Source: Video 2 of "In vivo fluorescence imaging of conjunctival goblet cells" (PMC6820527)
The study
The authors test moxifloxacin, an antibiotic eye drop with intrinsic fluorescence, as a topical label for non-invasive imaging of mucin-secreting goblet cells in the conjunctiva, in excised mouse tissue and in living rats.

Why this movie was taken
It is part of the in-vivo test. The eye of a gas-anaesthetised 15-month-old rat (strain not given) received moxifloxacin drops for 3–5 min, and the eyelid was rolled open and taped. Single-channel real-time confocal fluorescence microscopy, 405 nm excitation; green is emission at 430–650 nm, mainly moxifloxacin. There is no genetic marker. One panel, 7.3 frames/s, stated field 387.5 × 387.5 µm at 512 × 512 pixels (this file is 512 × 482). The conjunctiva is curved, so only part may be in focus at once; breathing can cause motion. No clock or scale bar is visible in the frames supplied.

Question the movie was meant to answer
Can individual cells, including goblet cells, be distinguished in the living conjunctiva with this label, and how are they arranged?

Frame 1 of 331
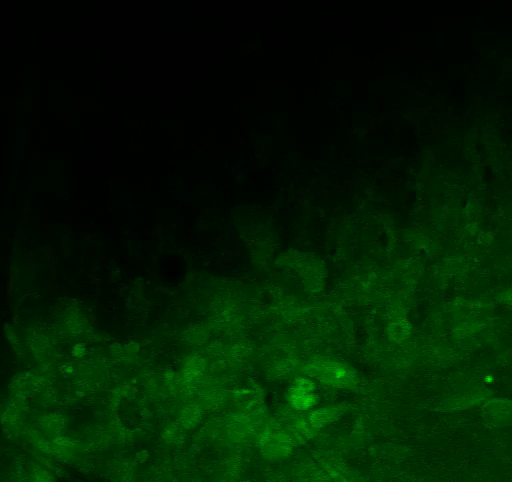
The conjunctiva is the eye's wet mucosa: stratified epithelium interspersed with goblet cells, over a stroma of collagen, vessels and immune cells. Goblet cells pack gel-forming mucin, chiefly MUC5AC, into apical granules and release it, largely under nerve control, so that tears spread and debris is trapped. Moxifloxacin is taken up by cells, and its intrinsic fluorescence reports where the drug accumulates, not mucin itself; the test is whether goblet cells retain enough to stand out in a living animal.

At the start, the drug has entered the tissue unevenly, and some cells are already distinguishable. Broad, flat, moderately labelled profiles, some tens of micrometres across, are probably surface epithelial cells, some perhaps loosening. Among them sit rounder bodies: a lobulated, strongly labelled one about 20 µm wide is a plausible goblet cell filled with granules, or a small cluster, while a ring of about 17 µm has a drug-poor centre, which could be a nucleus, a mucin store or a pore. Small intense spots may be drug-rich vesicles, debris or leukocytes. No regular goblet-cell array is evident yet. The unlit half probably reflects tissue curving out of focus, so it cannot be read as unlabelled epithelium.

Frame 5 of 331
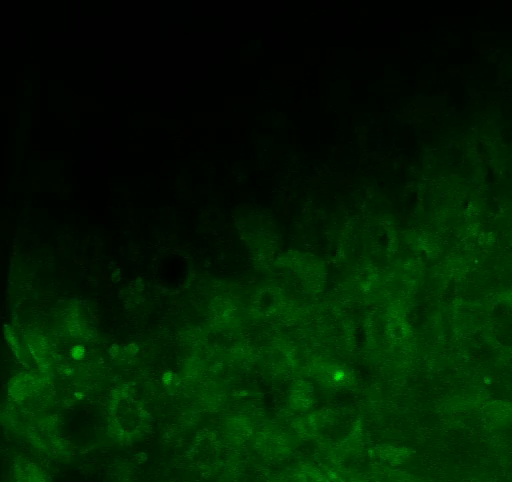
The conjunctiva has probably shifted along the depth axis, so we now see a different level of the same mucosa. Its cells hold steady for the first four frames. Then, within one frame interval (about 0.14 s), the lobulated goblet-cell candidate fades to a dim, smooth profile and the broad labelled profiles around it weaken. Other cells sharpen at the same moment, and landmarks keep their lateral positions. Mucin discharge or drug loss would not change so many unrelated cells together; a breath or a refocus would, though the direction in depth is unknown.

The new level shows more drug-poor centres with labelled rims. One, about 20 µm across, has a beaded border that suggests a rosette of small cells or vesicles around a pore, crypt or mucin-filled space. Compact bodies nearby look brighter, possibly leukocytes or drug-rich cells. The lobulated body's strong label is therefore confined in depth, which fits an apical granule mass but also a superficial cell.

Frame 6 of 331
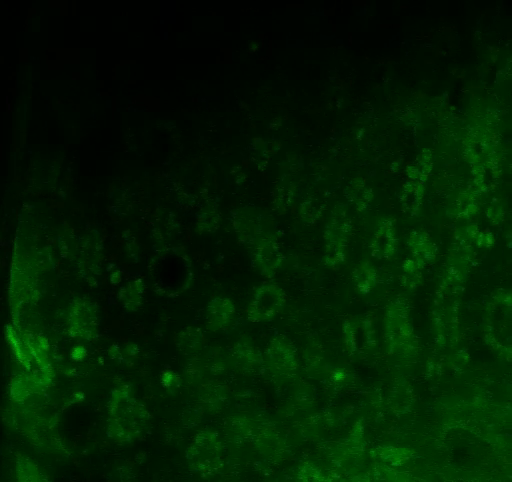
The conjunctiva now shows goblet cells probably organised in clusters, revealed as another shift in depth brings their level into focus within about 0.14 s. The broad, flat profiles fade while dozens of rosettes sharpen across the tissue. The compact bright bodies and the large drug-poor hole keep their lateral positions, so the cells were already there and labelled; drug uptake or secretion would not make them all appear in one frame. Loss of the flat cells suggests that focus went from the surface into the epithelium.

Each rosette is roughly 20–30 µm across, with several rounded subunits of about 8–10 µm, often around a drug-poor centre. Conjunctival goblet cells are known to lie singly or in clusters (PMC10755591), so each subunit is plausibly one mucin-filled cell and the centre a shared opening or mucin pool. Elongated double rows may be groups cut obliquely where the tissue curves. Ordinary epithelial cells lining crypts remain possible without a mucin marker. At the site of the earlier lobulated body only a dim smudge remains and no rosette stands out, so that body need not be one of these clusters.

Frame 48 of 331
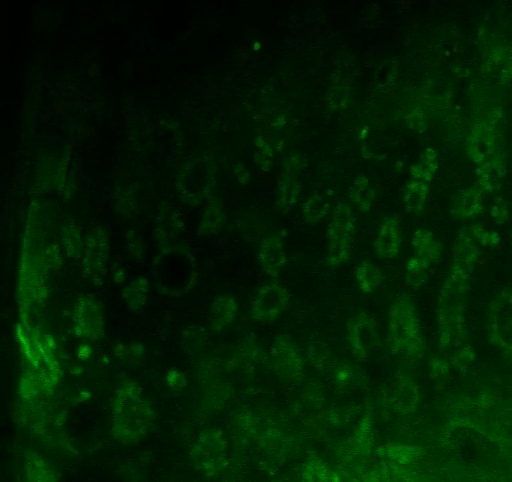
The goblet-cell clusters, if that is what the rosettes are, keep their drug load and arrangement for nearly 6 s. None empties, swells or changes place relative to its neighbours, so there is no visible mucin discharge; the whole mucosa has only slid a few micrometres together, probably with breathing or slow settling.

A slight further shift in depth still reveals more of the architecture. Early in the interval, new rings and rosettes sharpen in the previously dim tissue beyond the first clusters, while a remaining flat surface cell among them fades. This supports a curved sheet in which the clusters continue, rather than a patch without them. One group that looked like two parallel rows now closes into a ring around a drug-poor centre, which favours an obliquely cut cluster or crypt with a shared lumen.

The compact bright bodies stay in place, so they are not circulating cells. Crawling leukocytes would move too little in 6 s to exclude.

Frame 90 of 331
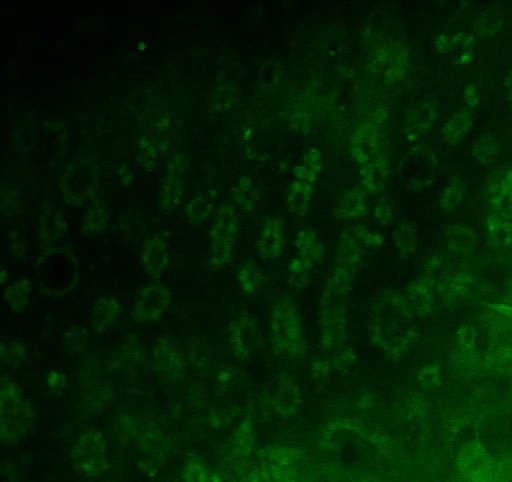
The mucosa briefly shows its superficial layer again, then the same deeper clusters, so the rosettes persist beneath the flat cells. The broad, drug-labelled surface cells and the lobulated body return within the first 0.3 s and stay for about 1.4 s; then the clusters are back in their old arrangement with their old contrast, too quick and orderly for secretion and reloading. The large drug-poor hole remains faintly visible at both levels, which favours a pore or crypt crossing the epithelium. No distinct rosette lies directly below the lobulated body, so it is more likely a superficial cell or cell group than the mouth of a cluster.

The whole tissue then glides about 90 µm, mostly at about 25 µm/s with one brief slowing and with spacing unchanged, probably a deliberate scan. More clusters appear beyond the first, including an oval ring some 35 by 50 µm around a drug-poor centre, extending the clustered pattern. That suits grouped goblet cells, but moxifloxacin alone cannot exclude ordinary cells lining crypts.

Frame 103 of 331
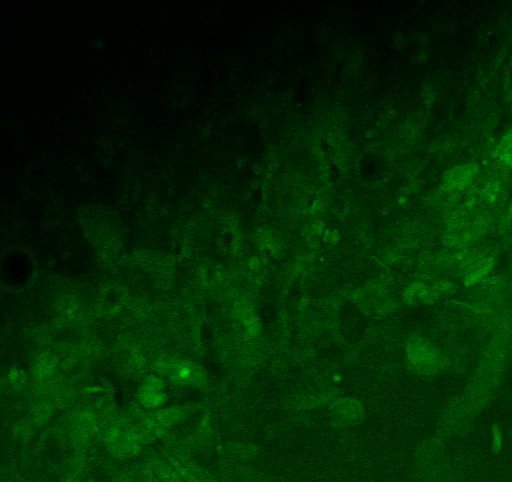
The clusters' drug-poor centres continue upward to just beneath the surface cells, which suggests that each rosette surrounds a shared space and perhaps an outlet. The tissue glides about 30 µm further, then holds still with the clusters unchanged. Within 0.3 s the focus rises until broad, drug-labelled surface cells appear while some rosettes are still faintly visible, so this is a level between the two layers. The large drug-poor holes keep their positions, so the two levels can be compared directly. Drug-poor gaps, some with labelled rims, lie over the centres of many rosettes and elongated groups, including the large oval ring. They match the centres far better than random positions do, so they are not chance openings between surface cells.

Such an arrangement suits goblet cells discharging into a common mucous crypt; in mouse conjunctiva, clustered goblet cells have openings at the surface (PMC5454891). Mucin-filled apices that exclude the drug could look similar, and a gap at this level need not reach the tear film. No secretion is visible. One compact bright body is stronger at this level and another is weaker, so these bodies lie at different depths and may not be one cell type.

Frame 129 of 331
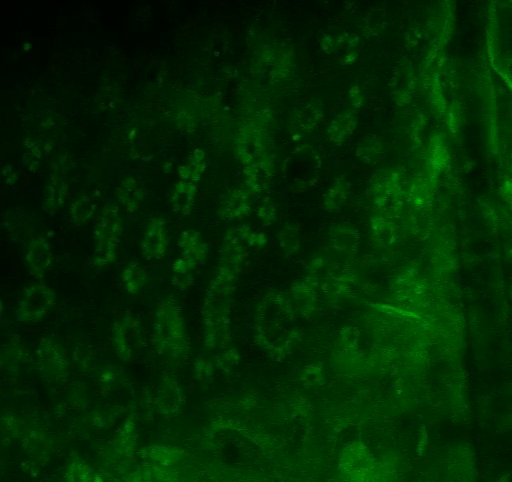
The conjunctiva's cluster layer lies intact beneath its flat surface cells, and only some clusters show evidence of an outlet. For about 1.2 s the focus rises a little further, sharpening the surface cells and the lobulated body. Surface cells now cover the gap above the large oval ring, and many of the other gaps become hard to follow, but a few small drug-poor spots persist and sit over labelled rosettes when the deeper level returns. A shared pore is therefore likely for those few, while other clusters may enclose a space roofed by surface cells.

Once the focus has dropped, the clusters keep their shape and label for nearly 2 s, with no visible secretion. Their cells stand out against dim surroundings, which suits drug retention by goblet cells. A beaded double row, roughly 90 µm long, looks more like cells lining a groove than a round cluster.

A gliding shift of nearly 60 µm in total, mostly while the surface was in view, brings in labelled bands along a straight dark strip, probably a mucosal fold, where distinct clusters become sparse.

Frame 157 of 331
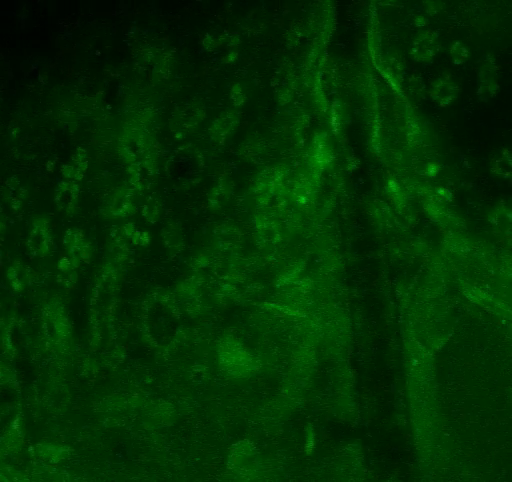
The goblet-cell pattern resumes beyond the straight dark strip, so the sparse zone in my last note is a local interruption, not the edge of the clustered region. The tissue slides about 85 µm in two quick steps with pauses between them, bringing in several rosettes of roughly 20 µm, each with rounded cells around a drug-poor centre. Their resemblance to the first group suggests a repeating unit of this mucosa. The strip, about 35–40 µm wide between labelled bands, is probably a fold that carries the epithelium out of focus; a blood vessel beneath is the main alternative, since in rabbit conjunctiva vessels under the epithelium shadow the same drug label (PMC10739799).

Late in the interval, a broad surface cell about 30 µm wide appears on the near side as clusters there soften. Across the fold, compact bodies and a ring sharpen instead, as a small focus shift through an uneven, curved sheet would produce. Clusters retain their label and arrangement, with no visible mucin discharge.

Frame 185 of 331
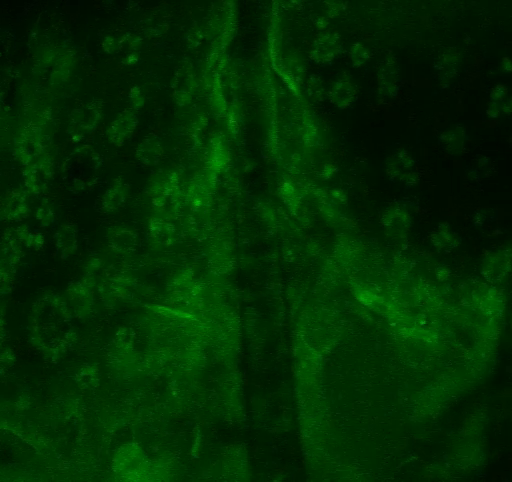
The goblet-cell clusters, still inferred from drug label and shape, extend on both sides of the fold beneath a continuing layer of surface cells. Within about 0.7 s the clusters give way to flat, elongated, drug-labelled cells, some finely striated, that slant toward the fold; by about 1.2 s later the deeper clusters have returned unchanged. Discharge and refilling would not do this. Such rises to the surface layer have now begun at about 6.5, 13.9 and 21.4 s, each lasting about 1.4–1.5 s and nudging the tissue about 2 µm the same way, so a regular movement of the animal, perhaps spaced deep breaths, is likelier than refocusing by hand; breathing was not recorded. At the surface the lower strip nearly fills with label and its dark part narrows. An open groove would look emptiest there, so a raised fold cut deepest along its crest, or a vessel beneath, fits better.

The tissue slides about 40 µm, rests, then slides a similar distance, bringing in at least six more rosettes, mostly 20–25 µm wide, beyond the fold. Dark gaps separate them, probably drug-poor epithelium, though tissue out of focus could look the same. On the near side, a ring sharpens beside or partly beneath the broad surface cell as that cell fades, so surface cells probably overlap some clusters.

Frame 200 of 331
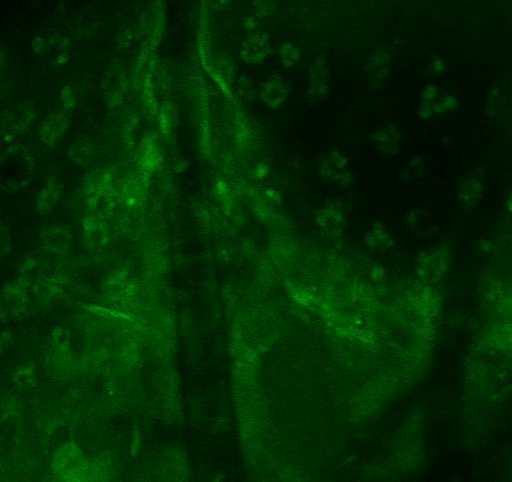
The conjunctiva continues its clustered pattern beyond the fold and reaches what is probably a second fold or crease. The mucosa slides about 50 µm in two quick steps, one in the first 0.3 s and one in the last 0.5 s, with more than 1 s of rest between them, and each cluster keeps its place relative to its neighbours, so no cell rearrangement or mucin discharge is visible. At the far side, a three-lobed cluster and its neighbours come fully into view, among them a faint broken ring around a drug-poor centre. Their label flickers slightly from frame to frame but shows no lasting rise or fall, so these cells neither gain nor lose drug visibly.

Beyond them, a drug-poor band separates the labelled tissue from another labelled patch, as a second fold would. In the first strip, faint cross-bands travel with the tissue and do not stream along it. That suits a fixed structure, but blood could move too far between frames to be followed, so a vessel is not excluded. Beside the strip, a smooth, dim area roughly 100 µm across seems too large for one surface cell; it may be an out-of-focus hollow or pooled mucus.

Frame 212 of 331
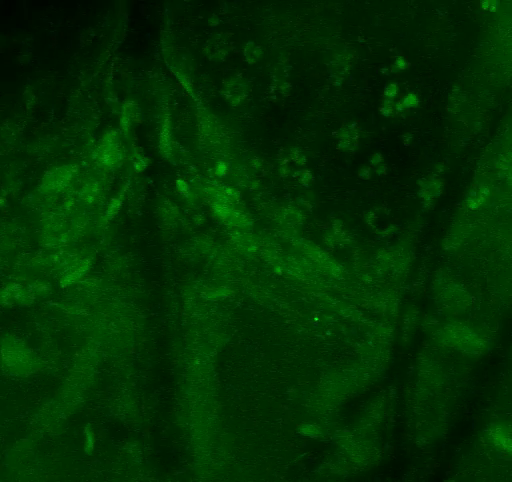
The conjunctiva's clusters hold still for about 1.4 s, apart from a few micrometres of jitter. In the last 0.3 s, the mucosa slides about 30 µm and the focus rises, about 7.4 s after the previous rise, so the regular movement continues. Near the first fold, the clusters give way to flat, elongated surface cells, with finely striated tissue running obliquely across the far bank. At the same moment the clusters farther out stay visible, and several sharpen: the three-lobed one brightens, a smudge beside it separates into rounded subunits, and a broken ring grows distinct. The clustered layer therefore probably sits higher there. This supports a focus change through an undulating sheet over drug uptake or mucin release.

The second drug-poor strip now continues obliquely, with a compact cluster and other labelled tissue beyond it, so the mucosa carries on past it. The strip looks narrower at this level, so it does not behave like a groove that widens toward the surface; a vessel, or the shadow of something above, remains possible. The large dim area persists at both levels, making a single surface cell still less likely.

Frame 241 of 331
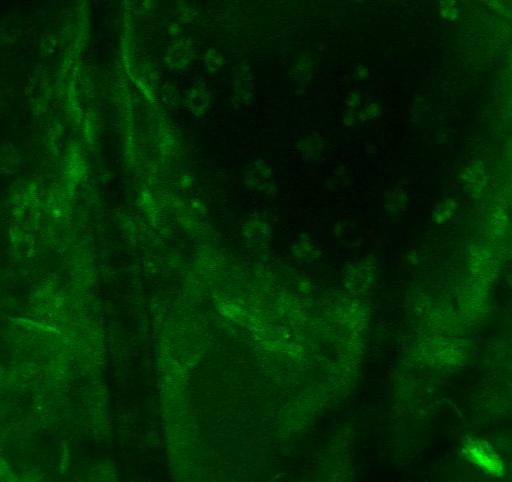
The conjunctiva shows stronger evidence that clusters have shared outlets. The mucosa slides about 30 µm in the first 0.7 s as focus rises further. At that level, one lobed cluster becomes a labelled rim around a drug-poor hole, and the broken ring becomes a hole with a thin crescent. About 0.7 s after the next view at this level, both clusters return beneath those holes, now at a deeper focus. This suits goblet cells grouped below a pore or crypt mouth, although drug-excluding mucin could look similar.

The clusters then hold their places for about 2 s. The three-lobed cluster and its neighbours fade together while those near the first fold stay clear, so slow focus drift through a raised area is likelier than secretion.

The second strip is narrow and sharp-edged near the surface but broad and blurred deeper. I now favour a surface crease, or a hair or fibre casting a shadow, over a buried vessel.

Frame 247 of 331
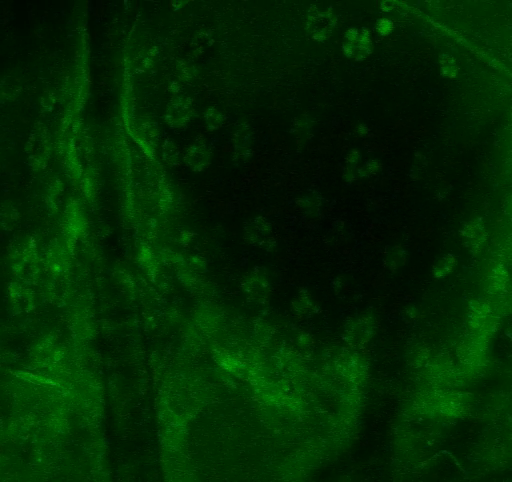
The conjunctiva's clustered pattern continues past the poorly labelled area, and the clusters there give the clearest view yet of how their cells are grouped. As the mucosa slides about 40 µm in 0.8 s with spacing unchanged, a rosette about 25 µm wide comes in, with roughly half a dozen rounded cells separated by thin drug-poor seams. Next to it, a similar-sized ring of cells surrounds an open drug-poor centre. These probably show one kind of unit cut at different depths: packed goblet cell bodies and a shared pore or mucus-filled space. A solid, bright body of about 13 µm nearby could be a solitary goblet cell or a leukocyte.

Clusters stay dim across the middle of the poorly labelled area but are bright around it, which supports a low dome with its centre cut deepest. A straight labelled band over 100 µm long, beyond the new clusters, travels with the tissue; it is perhaps another fold edge or an adherent fibre. No mucin discharge is visible.

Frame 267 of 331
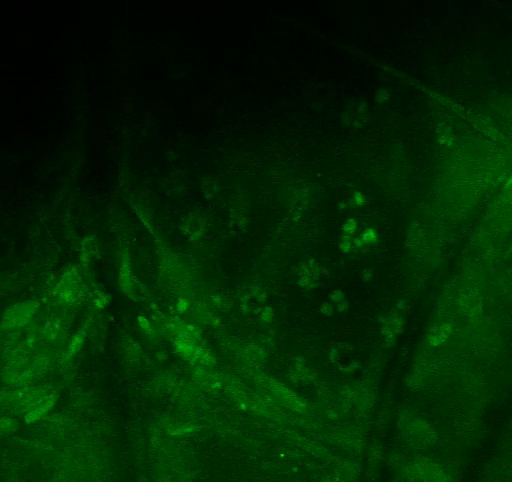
The conjunctiva's clusters now support the low-dome idea from my last note, because those in the poorly labelled area had been labelled all along and were simply cut too deep. The mucosa slides about 55 µm over the first 1.4 s and rests with its clusters unchanged. Then, within 0.4 s, focus appears to rise: flat, elongated surface cells return beside the first fold and the second strip becomes narrow and sharp. Clusters in the middle of the dim area sharpen together while those near its far rim fade, as expected if the ground falls away there; drug uptake or mucin release would not produce such opposite, simultaneous changes.

At this level, a former smudge resolves into three rounded cells, each about 9 µm wide, separated by drug-poor seams. The nearby broken ring again surrounds a dark hole. Cluster size therefore seems to vary, although other members may lie out of focus. The cells are probably goblet cells, still without mucin confirmation.

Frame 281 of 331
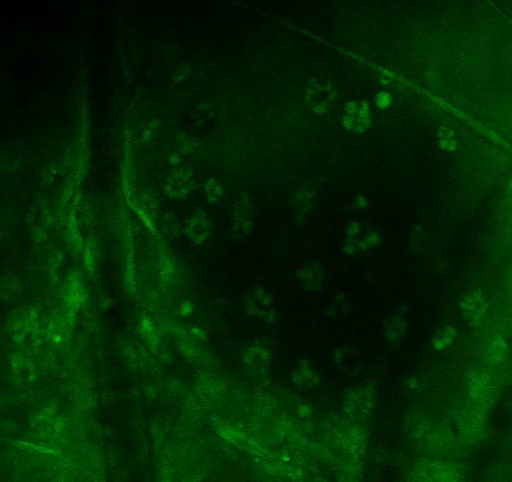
The conjunctiva's clusters show again that they lie beneath, not among, the flat surface cells. For about 1.3 s the mucosa barely moves laterally, while focus rises slightly and returns. Within the next 0.4 s it drops: surface cells on the near bank give way to fold walls and faint rosettes, and clusters around the dark area's margin sharpen while those in its middle dim. That margin-to-centre pattern is what a deeper cut through a low dome would give; mucin release would not be so ordered.

A crescent around a hole becomes a ring of several cells around a drug-poor centre, adding another likely shared outlet. The three-cell group gains no clear extra members at depth, so its small size is probably real. The solid body stays smooth and undivided, suiting one cell, goblet or immune. The long straight band, only about 5–9 µm wide, stays visible against its surroundings at both levels, so depth does not decide between a fold edge and an adherent fibre, whereas a finer line across the surface cells vanishes and must be superficial.

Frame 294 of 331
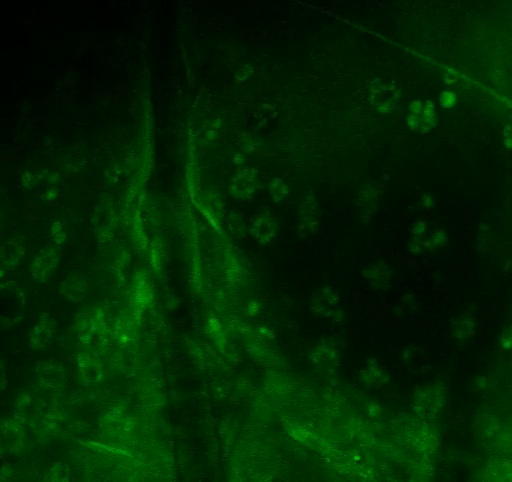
The conjunctiva's clusters on the near bank of the first fold come back into view with their drug label and grouped form intact, so the pattern is stable on both sides. The tissue stays almost still laterally for about 0.8 s, then slides back about 45 µm over the next second with its spacing unchanged, probably a return scan. Several rosettes and rings enter, including part of a large ring at least 30 µm tall around a drug-poor centre. Its neighbours identify it as the round ring seen on this bank before, not the larger oval one, so these cells have kept their places for more than 10 s out of view.

Focus probably deepens slightly as well. Diffuse near-bank label gives way to clearer rosettes and a smudge beyond the fold becomes a small ring, while clusters in the middle of the dome dim a little further. Such mixed changes do not suggest mucin discharge or drug uptake. The long straight band dims only along with the tissue beside it, so it gives no further clue to what it is.

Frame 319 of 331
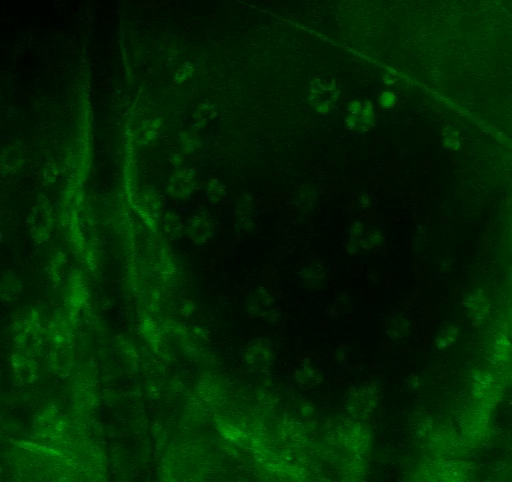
The conjunctiva's clusters now ring the dim area on its far side too, and this gives the low dome its best support yet. The mucosa slides about 35 µm in 1 s, rests for just over 1 s, then slides back about 80 µm in the last 1.1 s, with cluster spacing unchanged. As the far margin enters, label is arranged in order: broad, diffuse tissue outermost, then distinct clusters, then fading ones toward the centre. A flat optical section through raised epithelium would pass from surface to depth this way, whereas poor drug entry in the centre would not explain the outer surface-like zone.

During the rest, the near-bank round ring comes fully into view, roughly 30 by 35 µm, with a thin, fairly continuous rim rather than packed lobes. That suits a crypt or pore wall, perhaps filled with mucus. Its rim and the rosettes around it have the same shape and label strength as when the scan passed them before, so nothing was discharged or refilled visibly. The straight band now runs over 200 µm; its narrow, nearly constant width and similar label on both sides suit an adherent fibre at least as well as a fold edge.

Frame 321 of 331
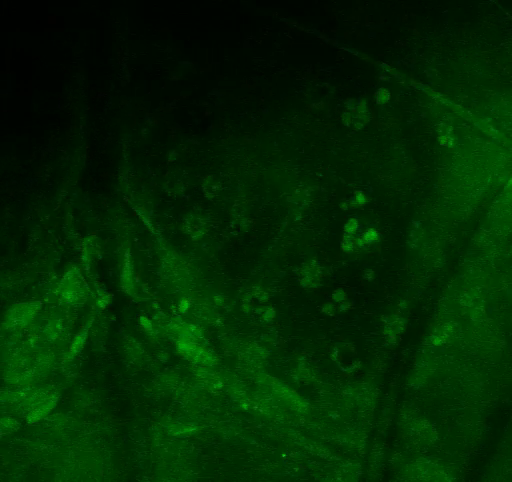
The conjunctiva's clusters in the middle of the dome prove to have kept their drug label while out of focus. Within about 0.3 s, and with only a few micrometres of lateral shift, focus rises. The lobed cluster there sharpens into three strong bodies of about 9–10 µm plus a smaller one, the three-cell group returns with no added members, and a nearby smudge opens into a broken ring around a dark hole. Clusters toward the far rim and beside the first fold fade in the same two frames, so drug uptake or mucin release is unlikely.

On the near bank, broad, spindle-shaped surface cells replace the rosettes. Farther along that fold the label simply dims, probably because the tissue falls away and the focal plane now lies above it.

The second strip again becomes narrow and sharp-edged at this level, with a faintly paler core. That fits a superficial crease or an overlying fibre better than a buried vessel.

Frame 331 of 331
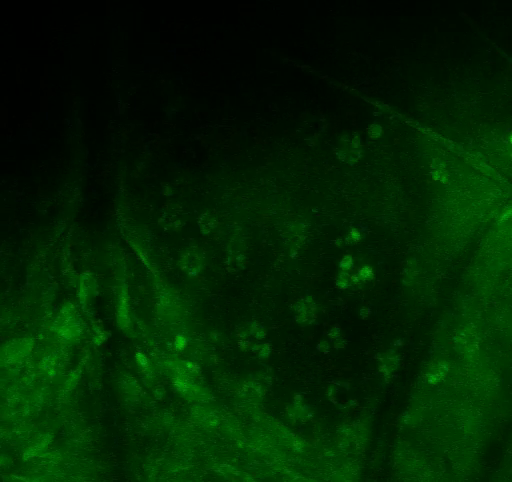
The conjunctiva ends the movie with the goblet-cell clusters in view still loaded with drug and in the same arrangement, and no cluster showed visible mucin discharge while it could be followed. Focus first rises a little further, sharpening the surface cells. The mucosa rests for about 0.7 s, then slides roughly 25–30 µm, and in the last 0.3 s focus drops and the clusters return together. This is the sixth such visit to the surface since the first clusters appeared; the visits begin about 7.4 s apart and this one too lasts about 1.5 s, so the depth shifts follow a steady rhythm, probably of the animal.

Comparing the two levels adds to the case for shared outlets. The hole with a crescent again becomes a ring of rounded cells. A small dark spot nearer the first fold sits over the drug-poor centre of an elongated cluster, whereas a larger hole beside a spindle-shaped surface cell lies about 10 µm off its nearest cluster, so not every hole is a proven pore. The three-cell group stays three-celled at the surface level.

Individual cells, and cells grouped in clusters beneath flat surface cells, can therefore be distinguished here. Calling them goblet cells still rests on shape and drug retention, without a mucin marker.

